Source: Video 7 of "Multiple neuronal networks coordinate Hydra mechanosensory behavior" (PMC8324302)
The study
The authors hold Hydra vulgaris, a small freshwater animal with a diffuse nerve net, in a microfluidic chamber about 110 µm tall. They press on the body with an air-driven valve, image calcium, and remove parts of the body to test what each contributes to the response.

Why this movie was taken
It is one of the resection experiments. The animal was cut lengthwise from the tip of the hypostome to the basal disk and imaged about 6–12 h later. Neurons express the calcium sensor GCaMP6s (green, brighter when calcium rises). Widefield, 4x objective, playback about 100x; the full protocol lasts 100 min. The white dashed circle marks the valve (400 µm wide, 20 psi), the blue dashed circle the peduncle region measured; the circles are not drawn in every frame. Below, the grey trace shows valve presses (1 s on, 30 s off, from about 20 to 80 min) and the blue trace the mean peduncle fluorescence; a vertical bar marks the current time. No scale bar.

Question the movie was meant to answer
How do neuronal calcium activity and body shape behave before, during and after repeated pressing in a lengthwise-cut animal?

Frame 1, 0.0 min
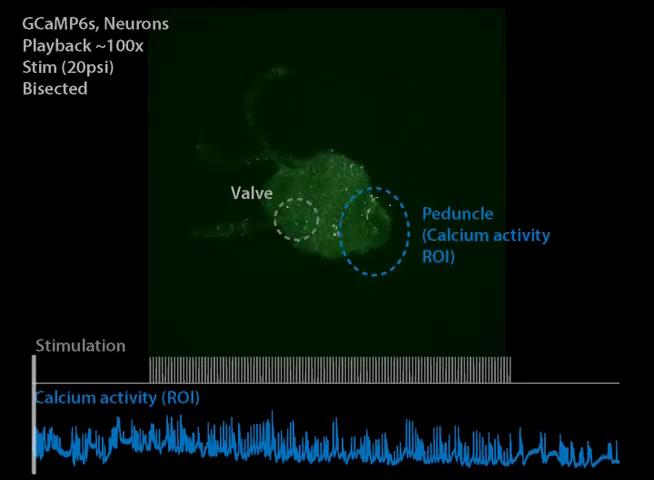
The animal is a Hydra: two epithelial layers whose muscle processes run lengthwise in the ectoderm and around the body in the endoderm, threaded by a diffuse nerve net without a brain. In intact Hydra, other work shows that contraction-burst neurons, including those concentrated in the peduncle, fire synchronously as the body shortens, both spontaneously and after touch. Neurons are also denser near the mouth and foot, so the lengthwise cut should leave part of both regions connected along the body, while severing connections around it. The experiment asks whether this partial net still converts a local press into peduncle firing and contraction.

Now, before any press, the animal is short and rounded, with three tentacles visible extending from its oral end. It is probably contracted, though wound closure after the cut could also round it up, and one frame cannot separate these. GCaMP6s marks scattered neurons over the body, along the tentacles and in a brighter cluster near the foot, so neurons persist at both ends; brightness alone does not show that they are firing. The valve lies over the body close to the tentacle bases, away from the peduncle. The plotted peduncle trace already spikes before stimulation, so touch responses must be judged against spontaneous activity.

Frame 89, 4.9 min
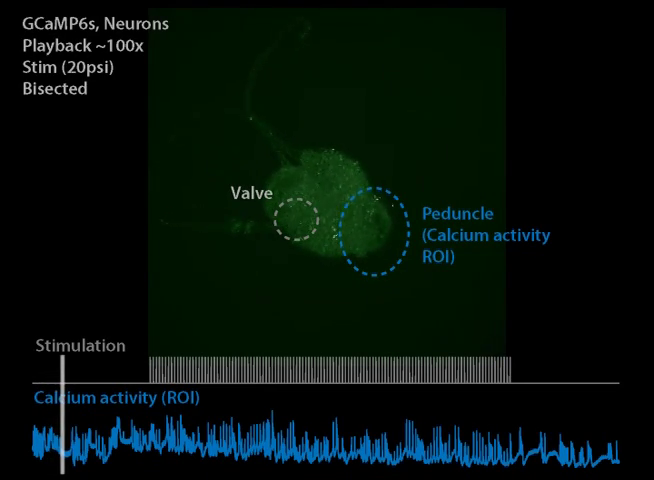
The cut animal is firing spontaneously: with no press yet delivered, peduncle neurons flash together at about 0.8, 1.6 and 3.3 min, and are dim at 2.4 and 4.9 min. GCaMP6s rises and falls in the same cluster, which supports real firing rather than just a dense patch of labelled cells. The flash at 3.3 min also includes neurons scattered over the body and coincides with one tentacle pulled in short, which re-extends by 4.1 min and is long and thin now. This fits a contraction-burst pulse spreading through the surviving net, though the frames are too sparse to show where it began.

The peduncle trace drops into a quiet gap around now after a dense run of spikes, probably the end of a burst. Even so, the body stays rounded while the tentacles lengthen. Repeated bursts may be keeping it short, but wound-related rounding or incomplete relaxation remains possible.

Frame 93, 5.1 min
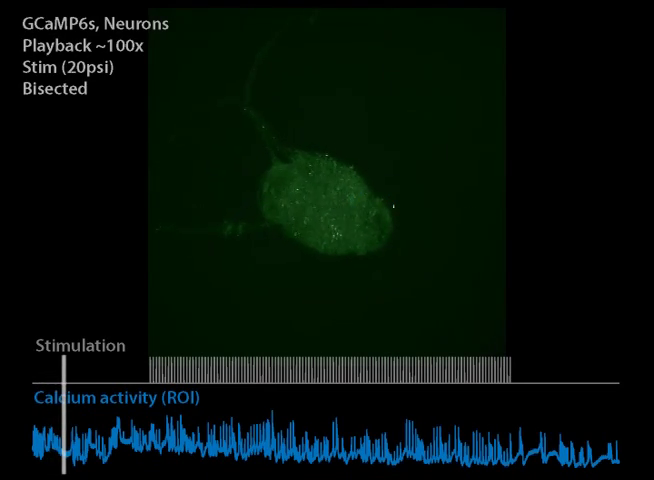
The cut animal stays in the quiet gap between bursts, and its body may be starting to relax. Over these 12 s the peduncle neurons do not flash together, and their trace sits near its low baseline. The body becomes a slightly longer, smoother oval, with a shallower indentation where it meets the peduncle, while the tentacles stay extended. With contraction-burst drive paused, the ectodermal muscle processes are probably losing tension, which would favour active contraction over wound rounding as part of the earlier short shape. The change is small, though, and a slight turn of the body could look similar.

GCaMP6s also marks scattered neurons and a small group in the body column beside the peduncle. In intact Hydra, other neurons in the net are active during elongation, but these frames cannot tell whether those cells are firing here. No press has occurred, so this is spontaneous behaviour.

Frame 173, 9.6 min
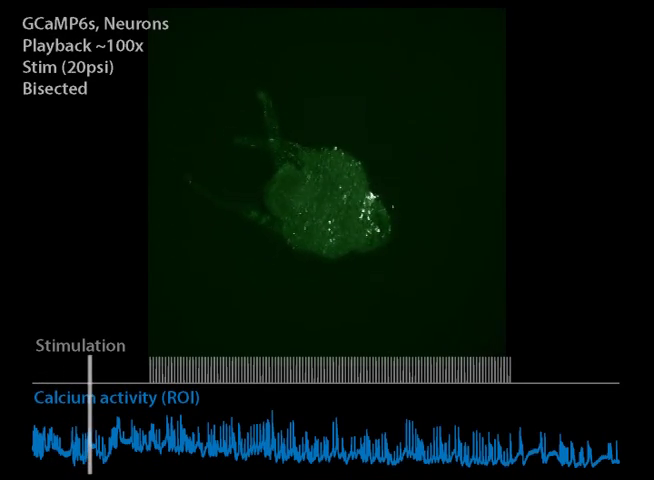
The cut animal completes a spontaneous cycle of elongation and contraction. While the peduncle neurons stay quiet, the body lengthens and narrows until 6.6 min. The peduncle trace then resumes spiking at roughly 6.8 min, and the body is already shorter and wider by 7.3 min. At 8.1 and 9.6 min, GCaMP6s flashes in the peduncle cluster and in neurons scattered along the column, with the body compact and the tentacles drawn in by 9.6 min. Between these flashes, at 8.8 min, the neurons are dim and the body is slightly more oval.

This strengthens the case that the earlier rounded shape was largely active contraction, since a body fixed by wound closure could not lengthen this much. Contraction-burst neurons probably drive the ectodermal muscle repeatedly, with too little time between pulses for full relaxation. The lengthwise half therefore keeps a working link between nerve net and muscle, and its unstimulated contractions set the baseline for the coming presses.

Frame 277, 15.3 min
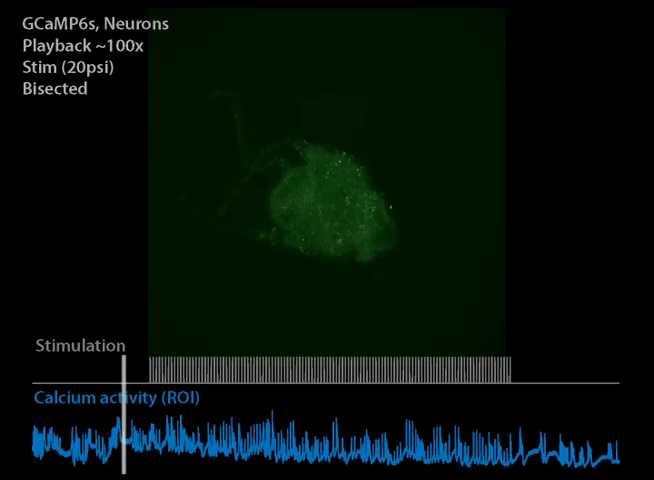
The cut animal drops from strong bursting to small, isolated pulses and then fires a new spontaneous burst, still before any press. After the 9.6 min burst, a few neurons along one edge of the peduncle flash at 10.9 and again at 12.0 min. Tentacles shorten and thicken with each of these small pulses and are long again by 11.6 and 12.4 min, so tentacle muscle contracts and relaxes with single pulses. The whole peduncle cluster then flashes strongly from about 13.6 to 14.9 min, with one brief dimming, while the trace climbs. The edge cells active earlier belong to the area of the larger flash, so the small pulses are probably partial recruitment of the same contraction-burst group.

The column follows the drive: it lengthens modestly between the small pulses, is short and round throughout the strong burst, and never lengthens as it did before 6.6 min. Pulses about a minute apart probably renew ectodermal tension before full elongation. By 15.3 min the peduncle cells are dim again, yet their trace stays above its earlier trough. Residual calcium could explain this, but so could tissue shifting within the measured region, so sharp spikes are safer evidence of firing than baseline height.

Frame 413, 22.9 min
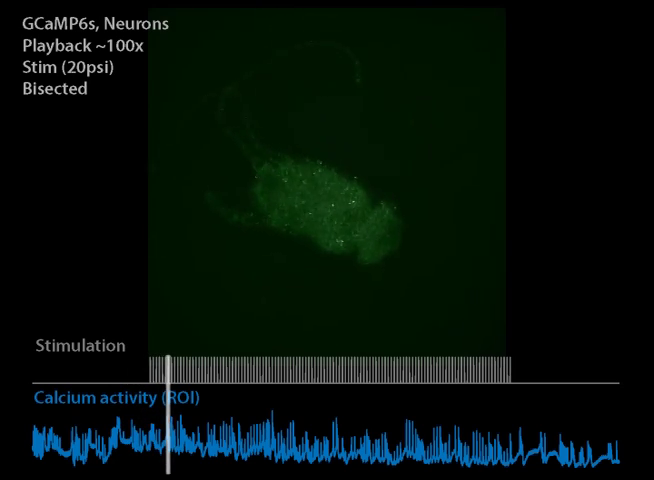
The cut animal elongates spontaneously, then enters the pressing period already in a contraction burst. With the peduncle neurons dark after 15.3 min, the column lengthens by roughly a tenth until 16.9 min. A strong peduncle flash follows at 17.8 to 18.0 min and another at 18.9 to 19.3 min, the column is short again, and by 19.1 min the tentacles have shortened and thickened. The similar flash at 20.2 to 20.7 min spans the first presses, but it may simply continue that burst, so it is not yet evidence of a touch response.

After that the peduncle neurons go dark, a tentacle is long and thin again at 21.6 min, and by 22.9 min, after roughly six presses, the column is about a quarter longer than at 19.6 min, with a clear notch where it meets the peduncle. Early pressing therefore does not hold the animal contracted: ectodermal muscle probably loses tension whenever contraction-burst drive pauses. A frame taken within about a second of a press, at 22.2 min, shows a dark peduncle, which suggests that the net is hard to recruit during this lull, though one frame could precede a slow response.

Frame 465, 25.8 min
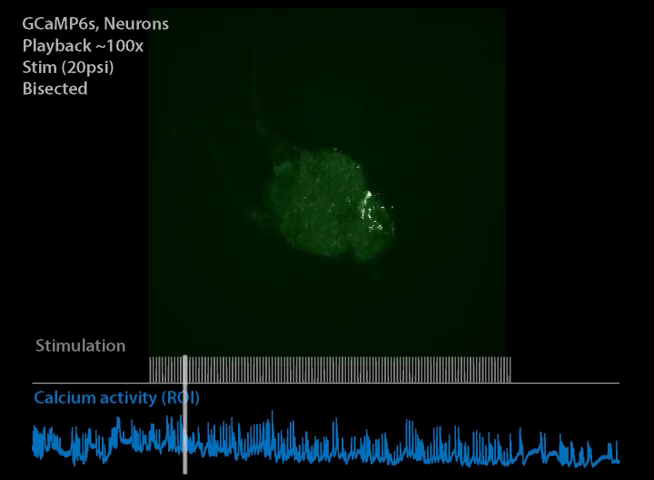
The cut animal leaves its elongated lull with a strong peduncle pulse and then keeps firing. At 23.1 min a band of neurons along the border between peduncle and column flashes brightly, and the column is already about a tenth shorter and wider than 13 s before. This pulse falls late in the gap between two presses, so it is probably spontaneous. The cluster is dim again by 23.6 min, then lights at 23.8 to 24.2 min, at 25.3 min and strongly at 25.8 min, when the body is compact. Repeated pulses are probably renewing ectodermal tension before the column can relengthen, although at least one tentacle stays long and thin.

About five or six presses fall in this interval. The flashes at 23.8 and 25.3 min each come within a second or two of a press, as touch-evoked firing would, whereas the flashes at 23.1 and 25.8 min do not. Touch and the intrinsic rhythm may therefore both be driving the net, though two matches could be chance.

The flash fills only one side of the peduncle, perhaps reflecting an uneven surviving net or focus.

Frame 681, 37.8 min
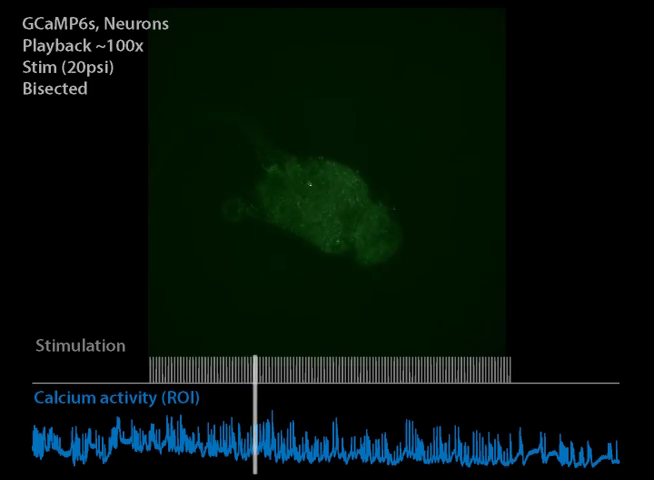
The cut animal keeps alternating contraction and relaxation through about 23 presses, and most presses that a frame catches are followed at once by a peduncle pulse. Firing continues past the 25.8 min burst, with peduncle flashes at 26.4, 27.6 and 28.4 to 28.9 min. The neurons then go dark, and the column lengthens by roughly a tenth until 30.0 min. From 30.9 to 31.8 min GCaMP6s brightens along one peduncle edge, in scattered column neurons and finally in sharply shortened tentacles, so activity spans the body despite the cut. The tentacle is long again at 33.8 min; flashes at 34.2 and 35.3 min come with a compact body, and by 37.8 min the cluster is dim and the column has relengthened.

In frames taken within about 4 s after a press, at 31.1, 32.7, 34.2, 35.8 and 37.3 min, the peduncle neurons are lit every time, against roughly a quarter of frames at other moments. This favours touch-evoked firing in the half-animal, added to spontaneous pulses such as those at 30.9 and 35.3 min.

One column neuron stays bright from 33.8 min whether or not the peduncle flashes, so its signal probably does not simply follow contraction-burst firing.

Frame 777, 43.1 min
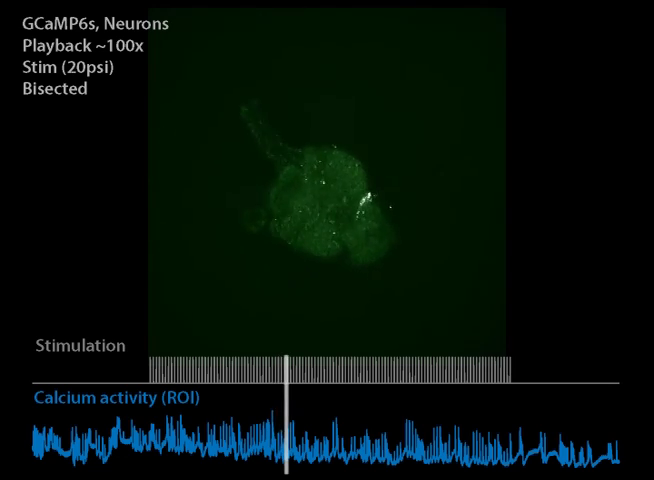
The cut animal fires a run of peduncle pulses, and its column relaxes and shortens between and after them. The cluster is silent at 38.7 min and flashes at 38.9 min; by 39.3 min the column has lengthened and narrowed. With the next flash, at 39.6 min, it is about a tenth shorter, and it stays oval through the pulse at 40.4 min while a tentacle remains long. The column lengthens once more by 40.9 min, and a stronger flash at 41.1 to 41.3 min again shortens it by about a tenth within 13 s, this time with a shorter, thicker tentacle. Once the cluster dims the tentacle is long again, and by 43.1 min, after another flash, the column has rounded up and GCaMP6s brightens more column and tentacle neurons, although the peduncle flash is confined to one edge. Pulses thus share column shortening but differ in how much of the tentacle muscle they recruit, perhaps because they spread differently through the net.

About ten presses fall in this interval. Frames within about 4 s after a press, at 38.9, 40.4 and 42.0 min, all show a flash. Others, at 39.6 and 41.1 min, come more than 10 s after a press, so not every pulse need be touch-evoked.

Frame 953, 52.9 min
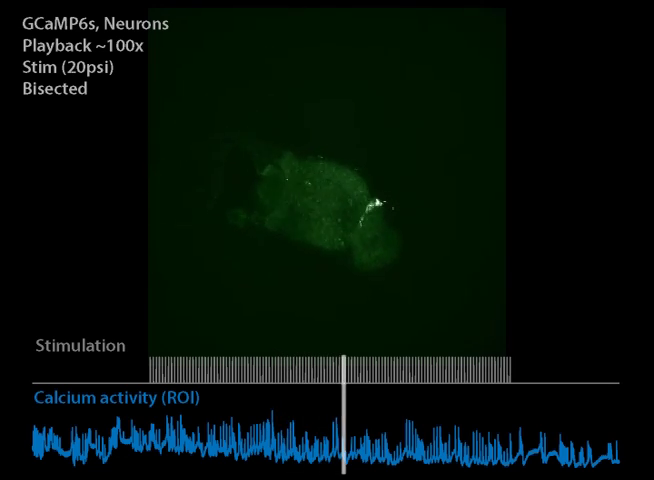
The cut animal now fires a peduncle pulse after every press that a frame catches. In frames within about 4 s after a press, at 43.6, 45.1, 46.7, 48.2, 49.8, 51.3 and 52.9 min, peduncle neurons are lit each time. At 49.8, 51.3 and 52.9 min the tissue under the valve is also darkened by the press itself, and the peduncle, well away from the valve, is already bright. Touch near the tentacle bases therefore reaches peduncle neurons quickly along the surviving half, although signals might travel through epithelium as well as the nerve net.

The neurons are dark at 46.4, 48.0 and 49.6 min, a few seconds before the next press in each case, so these are gaps between pulses and not a failure to respond. Several flashes, such as those at 48.4, 50.2 and 52.0 min, follow too late to be a direct response and may be second pulses or spontaneous firing.

At 52.9 min, during a press, the column is still long while a narrow band of neurons at the peduncle–column border is bright. This is probably the start of an evoked pulse, caught before the ectodermal muscle shortens; the band lies inside the area that flashes more fully at 51.3 min.

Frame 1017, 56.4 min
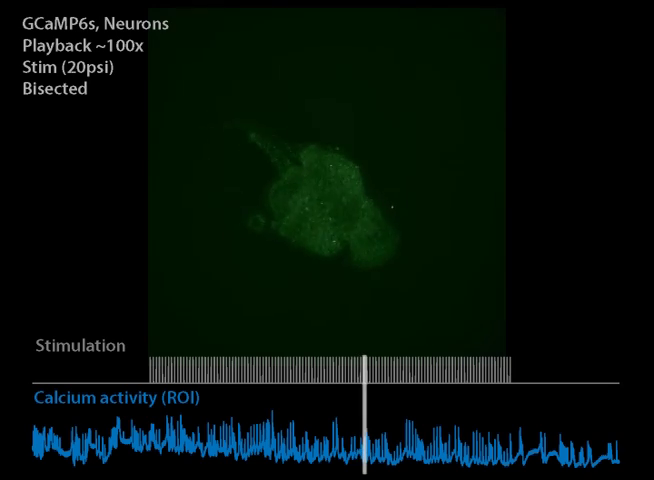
The cut animal contracts after the 52.9 min pulse and then passes through a stretch in which few frames catch firing. The column is about a tenth shorter and wider by 53.1 min, and a tentacle has drawn in short and thick while the border neurons are still bright, so one pulse shortens both. The band is nearly dark by 53.5 min and gone by 54.1 min, and the tentacle and column relengthen. This makes the border neurons likely members of the contraction-burst net, since contraction and not elongation follows their brightness.

At 54.4 min, as the valve presses, a few border neurons brighten faintly while the column is long. The column remains fairly long until 56.0 min. A small border group flashes weakly at 56.2 min, and by 56.4 min a tentacle is short and thick with GCaMP6s-marked neurons along it, while the peduncle cluster is already dim. The short tentacle therefore follows a small peduncle pulse by about 13 s and need not mean that it fires alone.

About seven presses fall in this interval, but apart from the frame at 52.9 min almost no frame falls in the few seconds after one, so the scarcity of strong flashes says little about whether touch still evokes them.

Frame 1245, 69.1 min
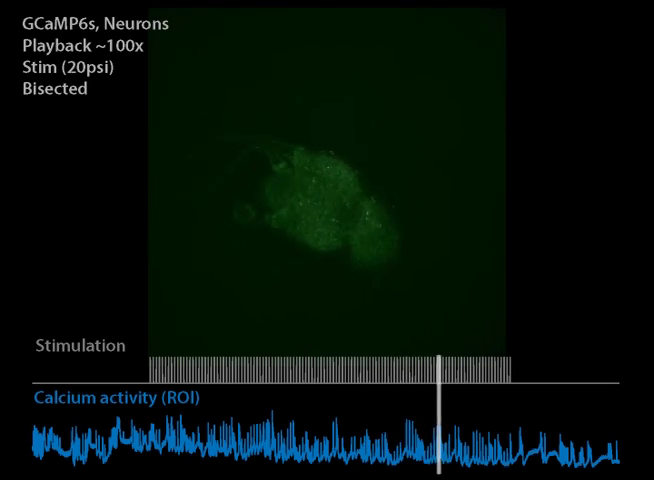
The cut animal fires a series of pulses, falls silent and elongates for about three minutes, then fires again. Strong flashes fill one side of the peduncle at 56.7 and 57.3 min, and smaller ones at its border follow at 58.7 to 58.9 and 60.2 to 61.1 min, with the column short and tentacles drawn in around several of them. From 61.3 min the peduncle goes dark and the column lengthens by nearly a tenth until 63.6 min, the familiar relaxation when contraction-burst drive pauses. A flash returns at 64.9 min, and by 66.0 to 66.7 min stronger flashes accompany a round column and short tentacles. The cluster is dark at 66.9 min and the column is oval again by 69.1 min.

The border neurons lie within the area of the larger flashes, so they are probably a partly recruited piece of the contraction-burst net.

About 25 presses fall in this interval. Frames about 3 s after a press are lit at 58.7, 60.2 and 64.9 min but dark at 61.8 and 63.3 min, in the elongated lull. The tall trace spikes that end the lull are spaced like the presses. Touch therefore usually evokes a pulse, but the net seems harder to recruit in the quiet, elongated state.

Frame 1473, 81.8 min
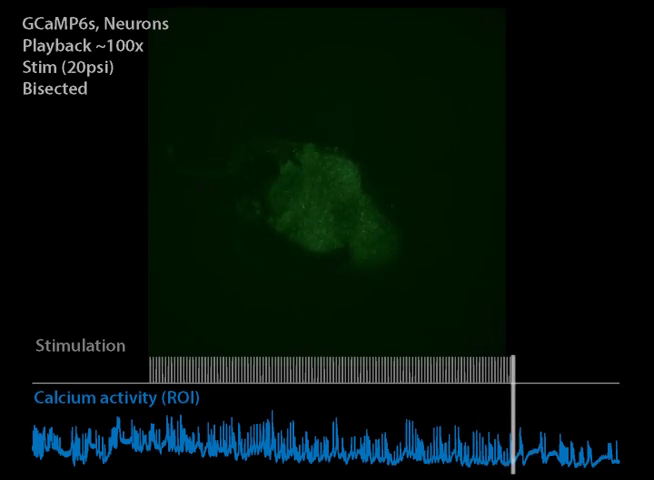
The cut animal answers presses reliably to the end of pressing, and its column shortens after them and relaxes before the next. Frames within about 4 s after a press, at 69.6, 71.1, 72.7, 74.2, 75.8, 77.3, 78.9 and 80.4 min, all show the same side of the peduncle lit, and at 80.4 min the press is visible as darkened tissue under the valve. The dark peduncle at 73.3 and 75.4 min falls between pulses. Over the whole pressing period 30 of 35 such post-press frames are lit, against about a quarter of the others, and flashes keep the press rhythm of about 31 s, which they do not before pressing. The half-animal thus converts local touch into peduncle firing, on top of spontaneous pulses.

The column is oval to long before a pulse and up to about 8% shorter 13 s later, as at 69.6 and 72.7 min. A tentacle is still long during the flashes at 71.1 and 77.3 min but short and thick at 71.3 and 77.6 min, so tentacle shortening follows the pulse within seconds and then outlasts the flash.

The recurring one-sided flash suggests a stable surviving group of contraction-burst neurons, though focus may hide others. By 81.8 min the tentacle is long again and the peduncle neurons are dim, with pressing just ended.

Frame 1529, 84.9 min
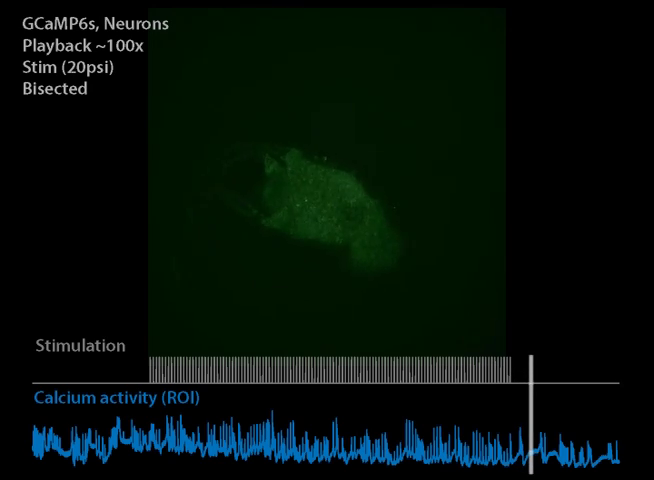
With pressing over, the cut animal fires one spontaneous peduncle pulse and then relaxes into its longest shape for many minutes. The peduncle neurons are nearly dark until 82.8 min, and the same side as before flashes strongly at 83.3 min, well over a minute after the last press, with the column shorter and a tentacle now short and thick. The surviving net therefore generates this pulse without touch.

The neurons are almost dark again by 83.8 min, while the tentacle is still short; it is lengthening at 84.0 min and long and thin by 84.2 min. Muscle relaxation thus outlasts the visible calcium signal by tens of seconds, so a short tentacle beside a dark peduncle can simply mark a pulse that has just ended.

No second pulse follows, and by 84.9 min the column has lengthened and narrowed, probably because contraction-burst drive has paused. The trace climbs smoothly without a neuronal flash. As the column lengthens, tissue fills more of the measured region while that tissue gets no brighter, so movement and not calcium explains most of this rise.

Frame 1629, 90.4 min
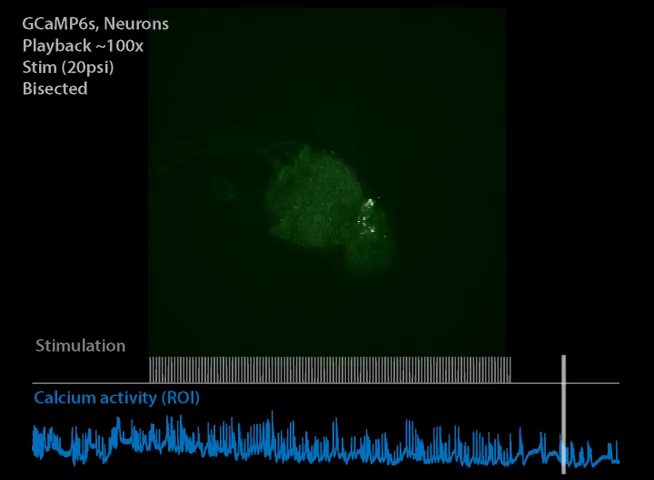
Freed from pressing, the cut animal now fires in short, widely spaced bouts, relaxing between them and shortening with each. Its column stays long through 86.7 min with the peduncle neurons dark. At 86.9 min a small group at the edge of the peduncle flashes, neurons along a tentacle brighten, and by 87.1 min the column is about a tenth shorter and rounder, with a tentacle drawn in and curled. Even a flash of a few visible cells can therefore accompany contraction of the whole body, though other participants may be out of focus. The neurons are then dark, and the column relengthens by 88.6 min as the tentacles extend.

From 89.3 min the column shortens gradually, before any flash is caught. At 90.2 and 90.4 min contraction-burst neurons on the same side of the peduncle flash strongly and the column is round. The tentacles stay long and thin during these first flashes, so tentacle muscle lags behind the column or is recruited separately.

Bouts at about 83, 87 and 90 min are sparser than the pulses under pressing and no longer keep the press rhythm, which supports touch adding pulses to an intrinsic rhythm, though activity could also have slowed with time.

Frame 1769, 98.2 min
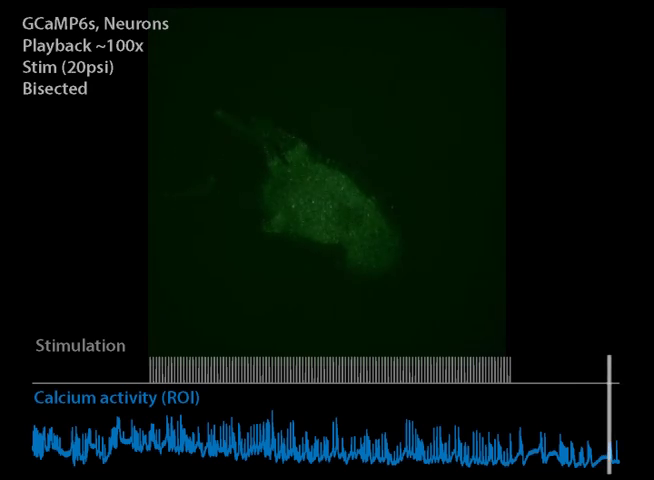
The cut animal continues its bout as a series of spontaneous pulses and, once contraction-burst drive pauses, relaxes into a long shape again. The same side of the peduncle flashes repeatedly from 90.9 to 91.3 min, at 92.0 to 92.2 min, at 93.6 to 93.8 min and at 94.9 to 95.3 min, with dark gaps between. The column stays compact through these pulses, and the tentacles shorten and thicken around several of them and lengthen in the gaps. Pulses a minute or two apart thus keep ectodermal tension up without any touch. After the last flash the peduncle neurons stay dark, and the column lengthens steadily from about 96 min to 98.2 min, when the notch on one side of the peduncle has nearly smoothed out. Ectodermal muscle is probably losing tension, though endodermal muscle may also help lengthen the body.

The trace again rises smoothly during elongation without a peduncle flash, as near 85 min. The lengthening body fills more of the measured region while its tissue gets no brighter, so tissue movement is the better explanation.

Without touch, the half-animal thus still alternates firing and contraction with quiet and elongation, so it can generate this rhythm intrinsically.

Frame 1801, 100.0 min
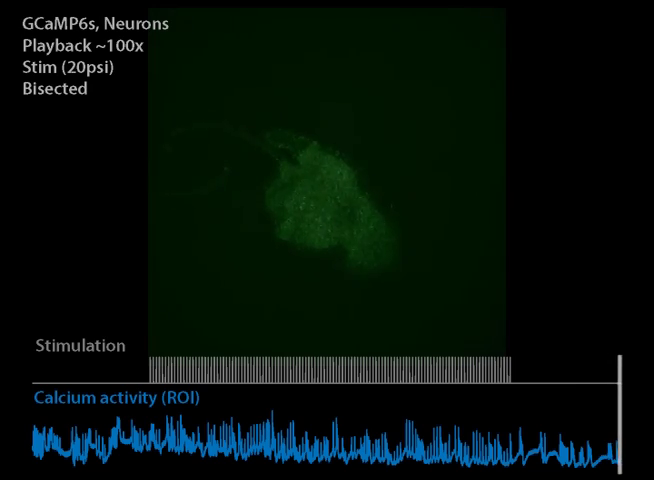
The cut animal ends its long relaxation by firing a new spontaneous contraction bout about 17 min after the last press. At 98.4 min GCaMP6s flashes in a small group of neurons along one edge of the peduncle-column border. The column is already shorter and rounder, its notch has returned, and a tentacle is shortening. By 98.7 min the flash covers the usual larger group on that side of the peduncle, and by 98.9 min only one of these neurons stays bright, while a tentacle is short and thick. The tentacles are thin and lengthening again by 99.1 min.

The trace shows a second spike near 99.5 min; at 99.8 min a tentacle is shorter again with the peduncle almost dark, probably just after that pulse. The column stays compact to the end, so two pulses about a minute apart probably renew ectodermal tension before it can relengthen.

The border group lights first and the larger cluster is bright 13 s later, which supports the border neurons being part of the contraction-burst net, though these may be two separate pulses. The half-animal therefore still couples intrinsic firing to muscle without touch.

